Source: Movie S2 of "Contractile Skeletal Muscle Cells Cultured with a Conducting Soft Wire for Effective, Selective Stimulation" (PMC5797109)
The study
The authors grow mouse C2C12 myoblasts in a collagen/Matrigel gel around a twisted wire of conducting polymer (PEDOT) and polyurethane, differentiate them into myotubes, and test electrical stimulation through the wire.

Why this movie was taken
It is one of a pair filmed at two pulse frequencies (S1 at 1 Hz, S2 at 20 Hz). This one is the 20 Hz case: constant current pulses of 5 mA, 10 ms, 50 µC each, between the internal wire and an external carbon electrode. The bundle had three days of growth and seven of differentiation, then was pre-exercised overnight with external electrodes; both ends are held by PDMS fixtures. Single transmitted-light view, no fluorescent marker. The paper gives an outer diameter of about 500 µm for the bundle and about 190 µm for the wire it encloses. No scale bar, clock or stimulus marker is visible in the frames supplied; frame interval and pulse start and stop times are not stated.

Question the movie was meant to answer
Does the bundle move during 20 Hz stimulation through the internal wire, and if so, what does the movement look like over time?

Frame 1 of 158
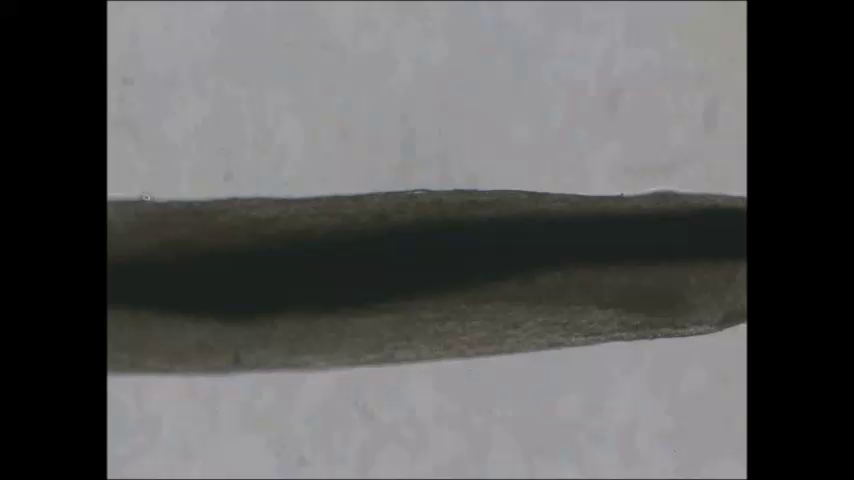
The bundle is a small engineered muscle: C2C12 myoblasts in a collagen/Matrigel gel, differentiated to fuse into multinucleated myotubes around a conducting wire. The wire blocks the light and forms the dark core, running obliquely and off-centre, so the muscle sleeve around it is uneven in thickness. Where the sleeve transmits more light, its fine grain runs roughly along the bundle, as expected if tension between the fixed ends aligned the myotubes, although single myotubes and sarcomeres are not resolved.

In skeletal muscle generally, a depolarising pulse makes the voltage sensor Cav1.1 open RyR1, calcium leaves the sarcoplasmic reticulum and binds troponin, and myosin pulls on actin until SERCA pumps the calcium back. At 1 Hz there is time to relax between twitches. At 20 Hz only 50 ms separates pulse onsets, so calcium and force should add up into a partly or fully fused tetanus, which would look like one held shortening. The test is whether current from inside recruits enough myotubes to do this. Because PEDOT can itself change volume as ions move, wire motion must be considered too.

For now the sleeve is continuous and smooth-edged, but one still cannot show whether it is relaxed or already contracting; this frame is the positional reference.

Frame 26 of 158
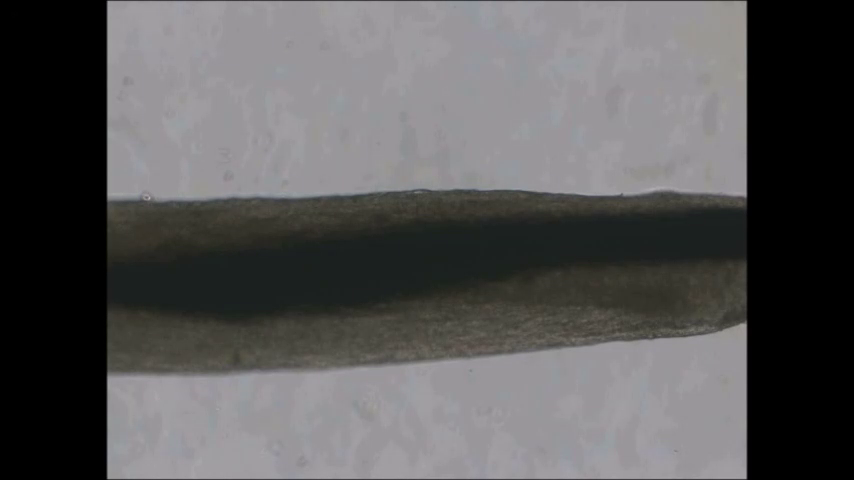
The muscle sleeve holds still through this interval: the outer edges, the attached debris or cell on the upper surface, and the wire all keep their positions, so the myotubes make no net shortening that can be seen and the PEDOT wire shows no swelling or bending. The longitudinal grain looks crisper, especially in the thicker sleeve below the wire, but this is the video's compression settling; it supports the earlier reading of aligned myotubes and is not contraction.

The simplest explanation is that pulses have not started and the myotubes rest, with calcium held in the sarcoplasmic reticulum. A fused tetanus already under way would also look still, as would weak, nearly isometric force between the fixed ends, so only a later displacement or release can separate these. Engineered C2C12 muscle sometimes twitches spontaneously; no such twitch is evident here, though a very brief one could be missed. This gives a steady baseline for judging any later movement.

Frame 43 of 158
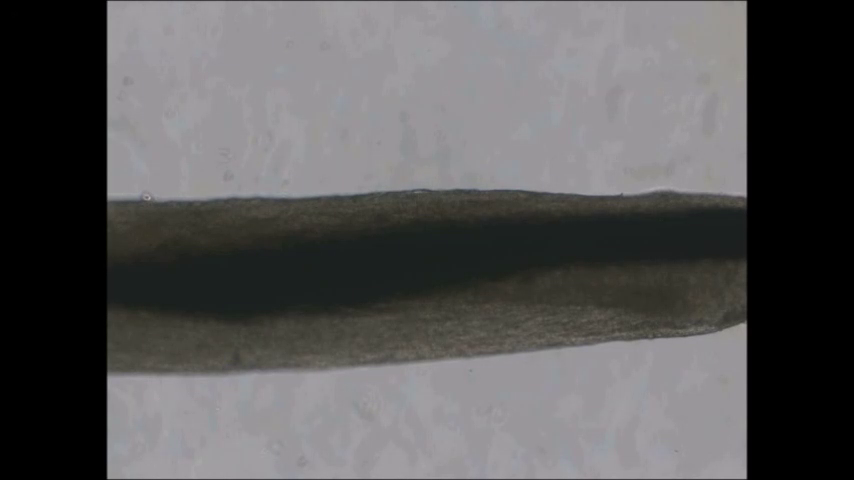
The muscle sleeve again shows no net shortening. Its outer edges, the particle on its upper surface, the dark fleck in the sleeve below the wire and the wire itself all hold their places to within about the flicker between frames.

The longer stillness makes frequent spontaneous twitching less likely, although a brief twitch could still fall between the frames compared. It also gives no sign of an unfused tetanus, in which calcium and force would partly fall between pulses and the tissue would tremble, but a small or very fast ripple could escape this sampling.

Resting myotubes before the pulses begin remain the simplest reading. A steady fused contraction, or force too weak to deform the gel and wire between the fixed ends, would look the same, so stillness alone does not show that the cells are unstimulated or unable to respond.

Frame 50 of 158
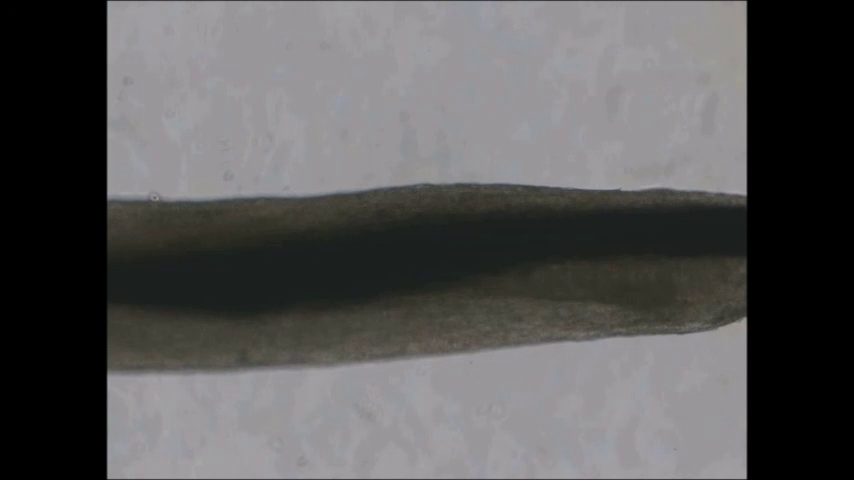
The myotubes have now contracted, shortening the sleeve along its length. The particle near one end of the view and the small spur near the other have moved toward each other, by about 2.2% of the distance between them. The middle also shifts sideways, bowing toward the thinner side of the sleeve, while fixed background marks hold still, so this is not stage drift. All of it appears in one step: frames up to 49 still show the resting bundle, and no intermediate stage is caught.

Because the marks converge, this is shortening rather than release of a held contraction, which favours rest in the earlier frames. Pulses have probably begun, with calcium release recruiting enough myotubes together to deform the gel. The wire shifts with the tissue, probably bent by the thicker, off-centre sleeve pulling unevenly, though PEDOT actuation could contribute.

The grain of the thicker sleeve softens and part of the outer edge blurs, while the edge near the spur sharpens. Motion blur alone would not sharpen an edge, so the contraction probably also tilts or rolls the bundle in the focal plane; lost alignment is unlikely. Later frames must show whether the shortening is held, as in a tetanus, or is a single twitch.

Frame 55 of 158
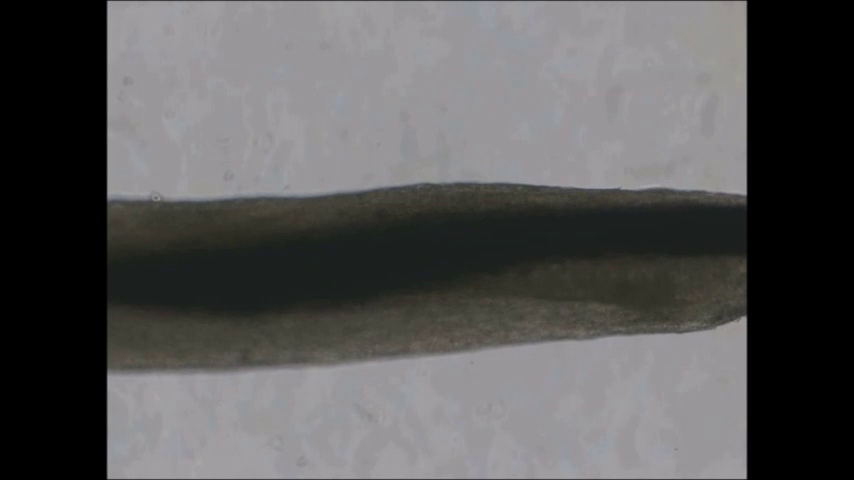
The myotubes hold their shortening and add slightly to it, from about 2.2% to 2.6%, so the contraction is now near a plateau. The particle on the upper surface creeps a little further toward the spur, which barely moves along the bundle, and the sleeve and wire bow marginally more toward the thinner side. These steps are far smaller than the shift at frame 50, and nothing springs back.

This slowing fits calcium staying high because pulses 50 ms apart arrive before SERCA can clear it, so myosin keeps cycling until its pull balances the stretched gel, the wire and the fixed ends. The grain of the thicker sleeve stays softer than at rest although the tissue has almost stopped moving, which fits a held tilt of the bundle better than motion blur.

A held force favours fusion into a tetanus, but the frames between 50 and 55 only repeat one image, so this is just the second view of the contracted bundle and could still fall near the peak of one slow twitch. Slow PEDOT actuation could also add to the small extra bending.

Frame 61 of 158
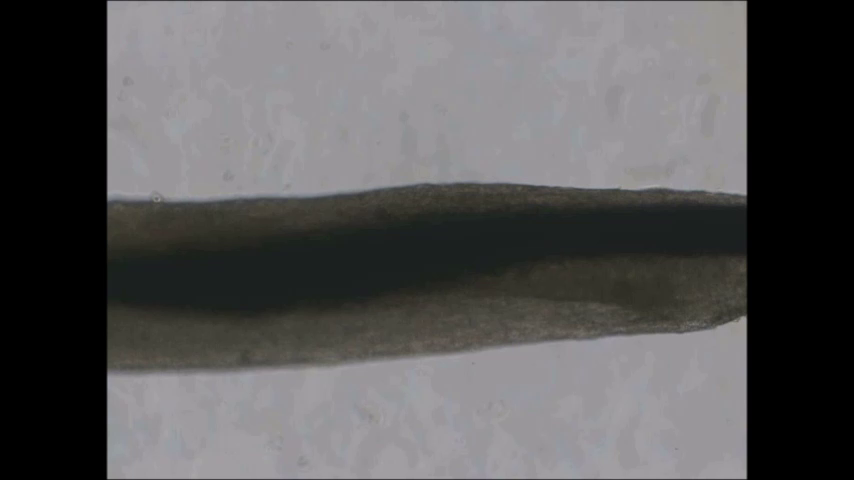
The myotubes hold the contraction at its plateau: the particle on the upper surface stays drawn toward the spur, moving by no more than about a pixel, and the sleeve and wire keep their bowed shape without springing back. Myosin pull and the elastic resistance of gel, wire and fixed ends are now close to balance. The hold has lasted longer than the rapid shortening before frame 50, which weakens the single-twitch reading, though a slow twitch cannot be fully excluded without a frame interval.

No trembling appears in the frames compared, as expected if calcium stays high enough between pulses for force to fuse, although a ripple below a pixel or missed by the sampling would escape notice. Nor does the sleeve lengthen, so there is no visible sign of fatigue yet. The wire's steadiness gives no evidence of continuing PEDOT actuation, but does not rule out an earlier contribution. Release when the pulses stop would be the clearest test.

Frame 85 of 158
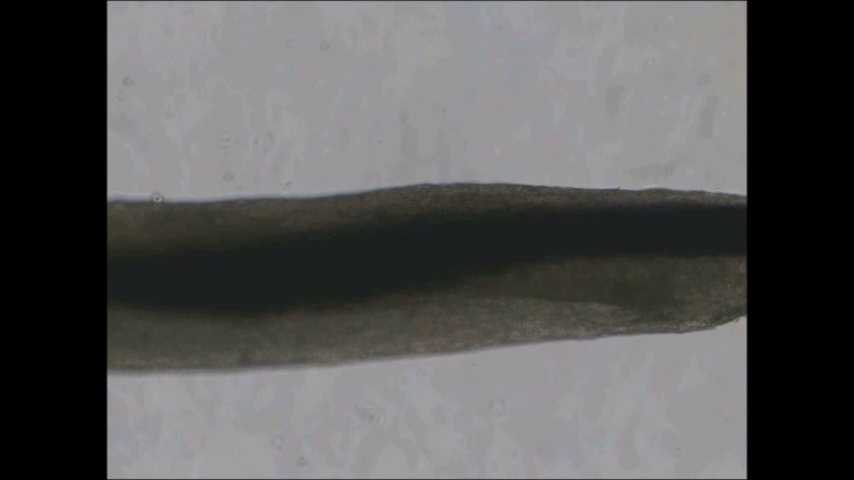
The myotubes keep the bundle shortened with no visible loss. The particle on the upper surface, the fleck in the thicker sleeve and the bowed wire all stay within about a pixel of their earlier places; nothing springs back, and any further shortening is a slight creep, from about 2.8% to 3.0%. The hold since frame 50 now spans at least 35 frames, while most of the shortening came in a single step. A single twitch would normally decay on a time scale closer to its rise, so a fused tetanus is now much the better reading. Calcium probably stays high on troponin, with myosin cycling against a balanced elastic load.

The absence of sag suggests that calcium release and ATP supply are keeping up, with no fatigue large enough to show as lengthening. Fusion may still be incomplete: the image is renewed only about every sixth frame, so a tremor at the 20 Hz pulse rate could go unseen. A lasting contracture or a set bend in the wire would also look this steady, so prompt recovery remains the deciding test.

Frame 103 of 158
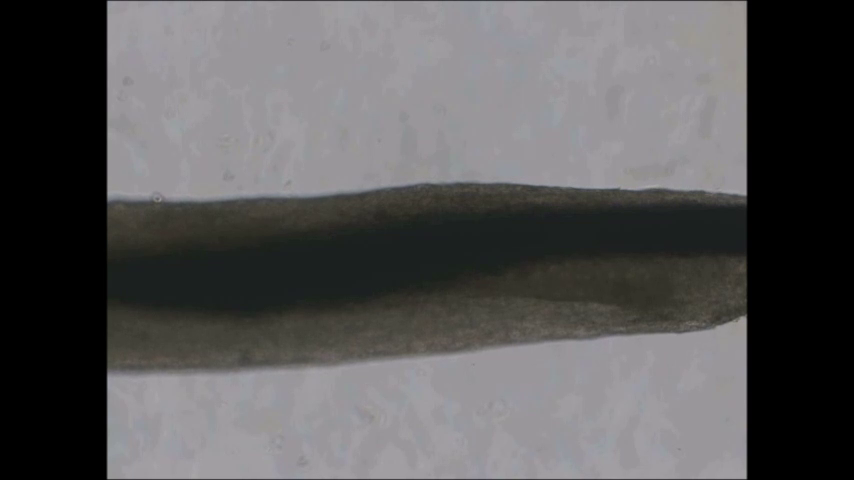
The myotubes keep the bundle shortened, with no visible change over these 18 frames. The particle on the upper surface, the fleck in the thicker sleeve, the spur and the bowed wire all stay within about a pixel, no more than the flicker between frames, and the hold since frame 50 now spans at least 53 frames.

The gel, wire and fixed ends act roughly as a spring, so shortening should track force. A pixel is only a small part of the original displacement, so force has probably not fallen by much more than a tenth. That suggests calcium release and cross-bridge cycling are being sustained, with little fatigue. The estimate is loose: collagen gel creeps under load, and a relaxing matrix could let slightly weaker myotubes hold the same length.

Nothing here separates active tetanus from contracture or a set bend in the wire; the bundle has not yet been seen to release.

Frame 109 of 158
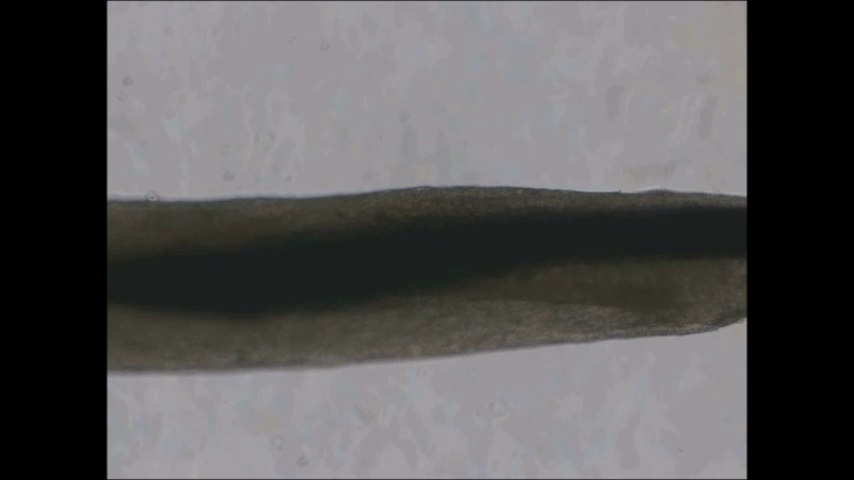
The myotubes are now letting go, and the bundle lengthens again. The particle on the upper surface and the spur have moved apart by about 1.4% of the distance between them, undoing a little under half of the roughly 3% shortening. The middle of the sleeve and wire swings about halfway back from the thinner side while background marks stay fixed.

Pulses have probably stopped: without new calcium release, SERCA refills the sarcoplasmic reticulum, troponin loses calcium and cross-bridges detach, so the stretched gel, wire and fixed ends recoil. The release begins abruptly after a hold of at least 53 frames, which strengthens the tetanus reading and argues against lasting contracture or a permanently set bend. Fatigue would more likely have shown as a gradual sag.

The wire could also return partly because PEDOT actuation ends with the current. Later frames must show whether the remaining shortening disappears or persists as gel creep or residual tension.

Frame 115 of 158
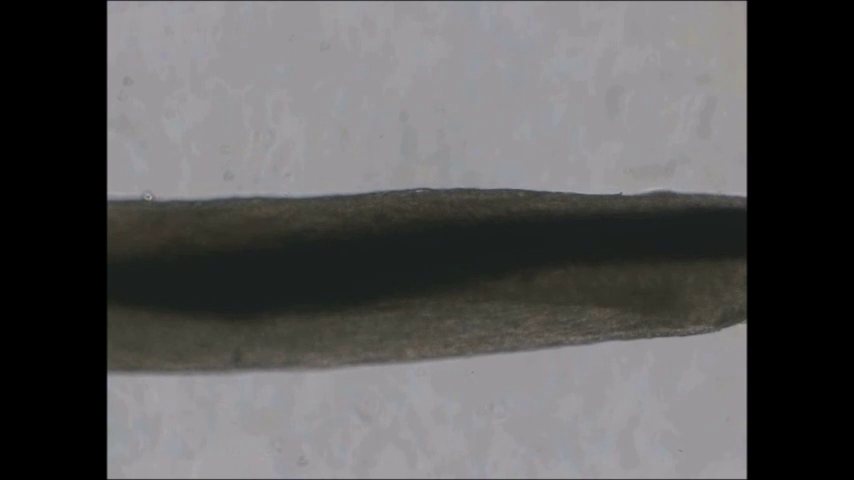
The myotubes relax further in this interval, and the bundle lengthens most of the way back. The particle on the upper surface moves away from the spur by a further 1.2% or so of the distance between them, so about 85% of the original shortening is now undone and roughly 0.5% remains. The middle of the sleeve and wire settles further from the thinner side while background marks stay put, and the grain of the thicker sleeve partly regains its sharpness, as expected if the tilt is also reversing.

Calcium is probably falling towards its resting level as SERCA pumps it back, so the remaining cross-bridges detach and the gel, wire and fixed ends recoil elastically. Frames 110 to 114 only repeat the image at 109, so the course of this lengthening is not resolved.

Such recovery argues against a full contracture. The small remainder could be slow calcium clearance, residual tension or gel viscoelasticity. The wire returns with the tissue, so a minor PEDOT contribution is still possible. Whether this last part disappears will show if recovery is complete.

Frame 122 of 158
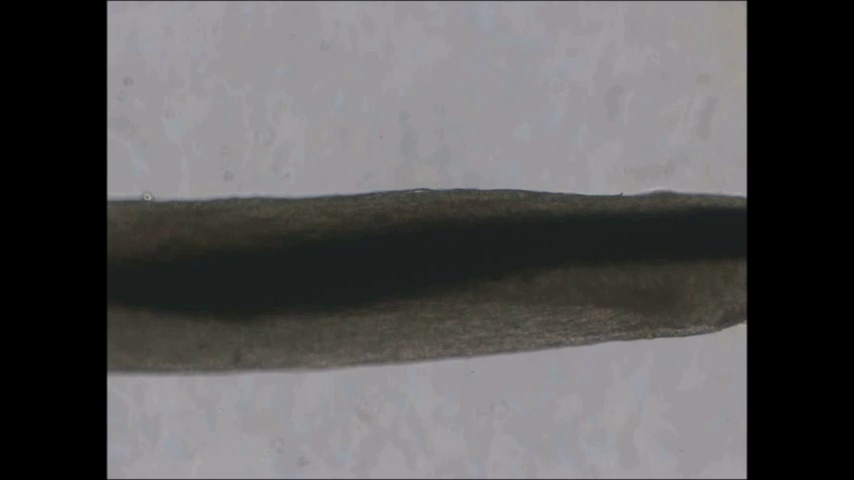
The myotubes complete nearly all of their relaxation, and the bundle comes close to its starting length. The particle on the upper surface and the spur separate by a further 0.2% or so, leaving no more than about 0.3% of shortening; the middle of the sleeve and the inward-drawn lower edge near the spur's end take the same small step back. Each shift is about a pixel or less, but the marks agree in direction. The longitudinal grain returns nearly to its resting crispness, partly as the tissue comes back into focus and partly from settling compression.

This slow tail after a fast release fits the last calcium being pumped back and the last cross-bridges detaching, with a viscoelastic gel also able to lag. The sleeve shows no after-contraction or spontaneous twitch, as might appear if calcium handling had been disturbed, though a very brief twitch could be missed. Recovery is now nearly complete, leaving little room for lasting gel creep or a set bend in the wire. It does not show whether the myotubes could respond equally well to another train.

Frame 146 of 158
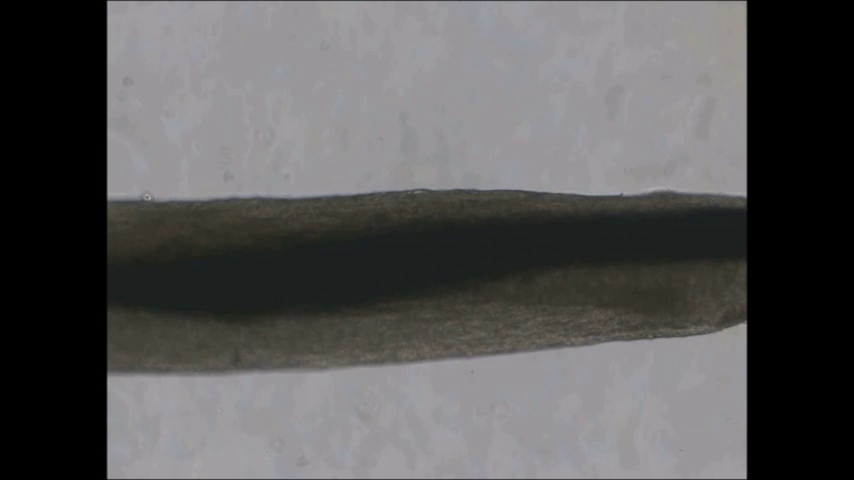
The myotubes stay at rest, with no renewed shortening over these 24 frames. The particle on the upper surface, the spur, the sleeve edges and the wire hold to within about a pixel; what little movement there is continues toward the starting position, so that less than 0.1% of the shortening remains.

The quiet since frame 122 outlasts the release itself. This suggests that calcium remains low in the myotubes and that the passive gel, wire and fixed ends set the length. It strengthens the view that the held shortening depended on the pulses, because the sleeve does not contract again on its own, though a brief twitch could be missed. The faint fading tail could be delayed gel recovery, but it is near the limit of what can be seen, and no larger drift suggests continuing PEDOT actuation. Whether the myotubes remain fully excitable is untested without another visible response.

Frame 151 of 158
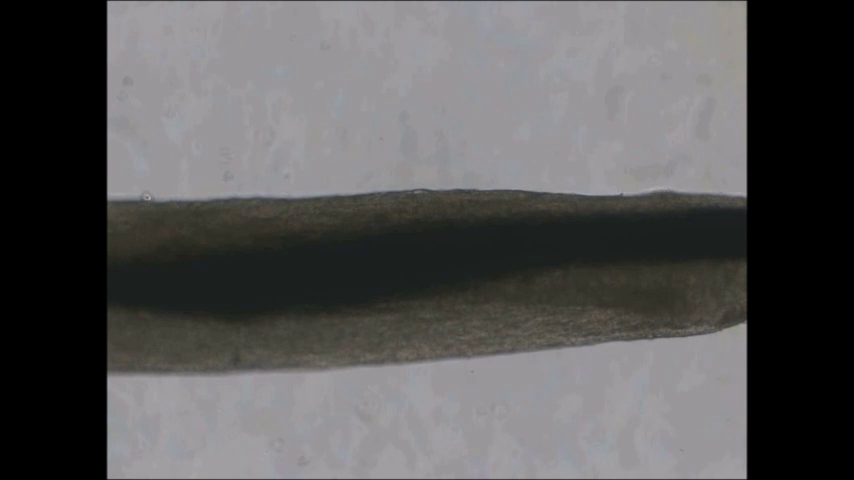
The myotubes remain relaxed, with no visible change over these five frames: the particle on the upper surface, the spur, both sleeve edges and the wire keep their places relative to the fixed background marks. The bundle has now stayed close to its starting length for about 29 frames since frame 122, so the passive gel, wire and fixed ends probably still set its length while calcium stays low in the myotubes.

So short an interval adds little, but it fits the earlier reading that the bundle answered the pulses with one held shortening, probably a tetanus, and then recovered. It shows neither a second response nor spontaneous activity, though a brief twitch between the compared frames could be missed. Without a stimulus marker, the link between the release and the end of the pulses is still inferred, and this rest cannot separate a small PEDOT contribution from the muscle's own pull.

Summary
C2C12 myotubes in the collagen/Matrigel sleeve act as a small muscle pulling against the gel, the wire and two held ends. Through frame 49 the bundle shows no visible shortening. At frame 50 the myotubes have contracted, in one step: two surface marks converge by about 2.2%, and sleeve and wire bow toward the thinner side. Slight further shortening brings this to about 3% by frame 85, held without visible sag to frame 108. At 109 a little under half is released, at 115 about 85%, and the rest fades slowly, with the bundle close to its starting position from 122 to 151. The true frame interval is not stated. In the companion 1 Hz movie twitches come every 26–29 frames; if both files play in real time at the same rate, the hold lasts a little over 2 s.

In skeletal muscle generally, pulses at 20 Hz can release calcium faster than SERCA clears it, so twitches fuse into tetanus. After the pulses, calcium falls, cross-bridges detach and the stretched structure recoils. Both the held shortening and its release fit this, though neither calcium nor force was measured.

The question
Yes, the bundle moves, as one sustained shortening with sideways bowing, followed by release. Onset comes at frame 50, the hold runs to 108, most recovery falls at 109–122, and the bundle then rests. Fixed background marks rule out stage drift.

The movie clearly answers whether and how the bundle moves, but only partly shows that 20 Hz stimulation drives it. Without a stimulus marker, pulse start and stop are inferred from the movement. The 1 Hz movie, from a different-looking bundle or segment, helps: each twitch there shortens the view by at most about 0.9% and is largely over within a few frames, so a hold of almost 60 frames at 3% is not one twitch of that kind, and summation into a tetanus is the best reading. Whether fusion is complete is open, because the image is renewed only about every sixth frame and ripple at the pulse rate would be missed. PEDOT actuation could contribute, and fatigue below about a pixel would escape notice.

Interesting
First, the tissue converges on a region nearer the spur: the particle moves nearly three times as far as the spur, and the lower edge beyond the spur also draws inward. With both ends held, this segment may shorten by stretching weaker tissue or compliant attachments outside the view. Confidence in the movement is high, in the cause low. Surface beads with whole-bundle tracking and calcium imaging would test it.

Second, the middle bows toward the thinner side, as expected if the thicker sleeve pulls harder off-centre. Through the hold the grain of the thicker sleeve stays softer while one stretch of edge sharpens, and both reverse on release, so the bundle probably also tilts or rolls through focus. Part of the apparent shortening and bowing could come from that. Confidence is moderate, since PEDOT actuation could contribute. Compare centred wires, cell-free wires and bundles treated with a myosin inhibitor, viewed from two sides.

Third, shortening creeps from about 2.2% to 3% after its fast onset, and at 115 some 15% of it remains, fading over later images. Slow calcium clearance in immature myotubes, or gel viscoelasticity, could cause such tails. Confidence is moderate that the tails are real, because several marks agree, and low for the cause. High-speed force and calcium recording, with partial SERCA inhibition and passive stretch-release controls, could separate them.

